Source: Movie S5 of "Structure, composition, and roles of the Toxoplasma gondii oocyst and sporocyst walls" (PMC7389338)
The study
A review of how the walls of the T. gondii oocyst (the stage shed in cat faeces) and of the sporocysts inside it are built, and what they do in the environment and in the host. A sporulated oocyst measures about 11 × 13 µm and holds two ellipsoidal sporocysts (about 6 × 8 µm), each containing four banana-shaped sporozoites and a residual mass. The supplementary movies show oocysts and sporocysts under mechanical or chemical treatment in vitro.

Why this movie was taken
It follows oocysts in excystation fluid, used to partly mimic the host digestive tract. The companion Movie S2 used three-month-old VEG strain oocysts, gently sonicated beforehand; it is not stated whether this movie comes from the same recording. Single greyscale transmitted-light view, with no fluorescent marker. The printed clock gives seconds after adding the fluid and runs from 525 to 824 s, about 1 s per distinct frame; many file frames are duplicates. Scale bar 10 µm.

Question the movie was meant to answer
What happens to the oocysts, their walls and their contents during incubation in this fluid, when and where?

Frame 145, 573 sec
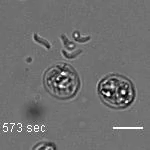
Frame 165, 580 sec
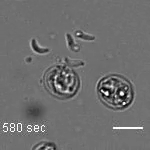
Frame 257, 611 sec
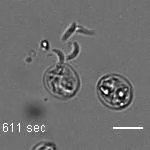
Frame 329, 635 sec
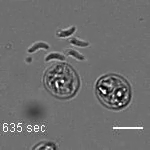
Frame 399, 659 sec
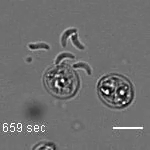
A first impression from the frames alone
Fast front, slow rear: a sporozoite comes mostly out within a second, then its rear stays at the exit for about 20 s. Seen: nothing projects at 609 s and about 5 µm of body is outside at 610 s, but the near end stays at the exit until about 628-632 s while the free part swings. The filmed pair showed a shorter delay (up to about 12 s). Inference: exit has two steps. The rear could be gripped by a snug elastic gap, could lose traction once the front leaves the wall, or could be tethered to residual-body material inside. The background does not describe a slow release step.

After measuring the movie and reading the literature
Sporozoite darts out, then its rear sticks
In one opened Toxoplasma oocyst, a sporozoite pushed most of its visible length out within about one second, showed little further advance for about 13 seconds, then lengthened by up to a micrometre and broke contact with the wall about 20 seconds after it first appeared.

What cannot be shown comes first: this movie has one focal plane and no label, so whether the rear of the sporozoite was gripped inside the wall gap, and by what, is untested. My control for tilt went partly against the grip reading.

What is seen is a fast front and late release. At 609 s nothing projects; at 610 s a fifth sporozoite is mostly out, beside the free fourth. Its part beyond the wall line stayed at 5.86 ± 0.22 µm from 611 to 623 s, rose to the full 6.9 µm by 628 s, and the near end left the wall at about 631 s. The delay thus splits into about 13 s with little advance, about 5 s of lengthening, and about 3 s of contact at full length. The free part meanwhile pivoted about a fixed near end.

How much was still hidden is uncertain. Moving the wall line and threshold gives a shortfall of 7-20%, never zero. A measure that needs no wall line, from free tip to pole, drifted between 5.1 and 5.9 µm and then jumped to 6.6 µm at 626 s. This supports a late slide but not a perfectly flat hold, and bending may contribute. A free cell elsewhere in the field looked just as short for 11 s, presumably tilted. So the fifth could have been outside and tilted. I still favour the gap, because the length returned just before release and the near end sat at the opening throughout, but at about 45%.

Among three exits filmed from start to detachment, all three had a fast front, two kept the near end at the gap for about 20 s, and one was away in about 5-6 s. The first reader's figure of up to 12 s for the pair is too short. Only the fifth gave a length trace. Contact alone proves little: free cells also came back to rest an end at the pole. A thin neck in the pair fits a narrow opening, while the fifth's own neck is near the resolution limit.

The other movies do not show exit through a wall gap. The source says only that sporozoites leave through a gap, and Figs 6, 7 and S1 show no kinetics. The nearest known case is stalling of Toxoplasma motor mutants at the entry junction. What is left as new is a timing record from one oocyst: real, small, and in need of three-dimensional imaging of many exits.

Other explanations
(1) Fully outside, tilted out of plane with its end on the wall (about 30%, raised after the control): a tilt of about 32 degrees would give 85% (inference), and one free cell looked that short for 11 s. Against: the near end stays exactly at the gap and full length is regained just before release. For the last 3 s resting is what is seen; free cells also lie with an end at the pole (fourth, frames 165-193 and 243; fifth, frame 399), so contact is not retention. (2) Jamming with, or pushing by, the next body (about 12%): a dark spot is at the lip from about frame 295 (624 s), as the slide starts; could be a wall lip. (3) Tether to residual material (about 8%): no strand seen after frame 317, but a thin one would be missed. (4) Measuring or imaging artefact (about 5%): frame spacing even, focus change is at 571-573 s, but length depends on the wall line.

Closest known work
Nearest: PMC6893294 (opened, passages): Toxoplasma tachyzoites constrict at the entry junction; motor mutants stall up to 8 min about when the nucleus reaches it. Same: stall part-way through a tight ring. Differs: entry, molecular junction, mutants. PMC7389338 (opened, passages): same event filmed, kinetics not described. PMC10721906 (opened, passages): Plasmodium sporozoites leave by small capsule holes, some partly traversed in stills; no per-cell timing in passages read. PMC5262382 (opened, passages): Plasmodium egress preceded by motility; no two-step exit in passages read. PMC5027544, PMC7248298 (opened, passages): Toxoplasma excystation in macrophages; no single-exit kinetics in passages read. Left as new: only the timing of exits at one T. gondii oocyst gap, with one length trace. Older excystation papers were not reachable.

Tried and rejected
First masks and circle fits leaked or were misplaced; the clipped mask of a check replaced them and was varied in a check. Its ending at the wall is imposed by the clip, so the plateau's near end is not an independent measurement. Extent of the sixth projection was contaminated by neighbours early on. S3 opens between two frames, so exits cannot be timed. Two-step exit as a general rule was rejected: one trace, and the right cell of the pair left in about 5-6 s.

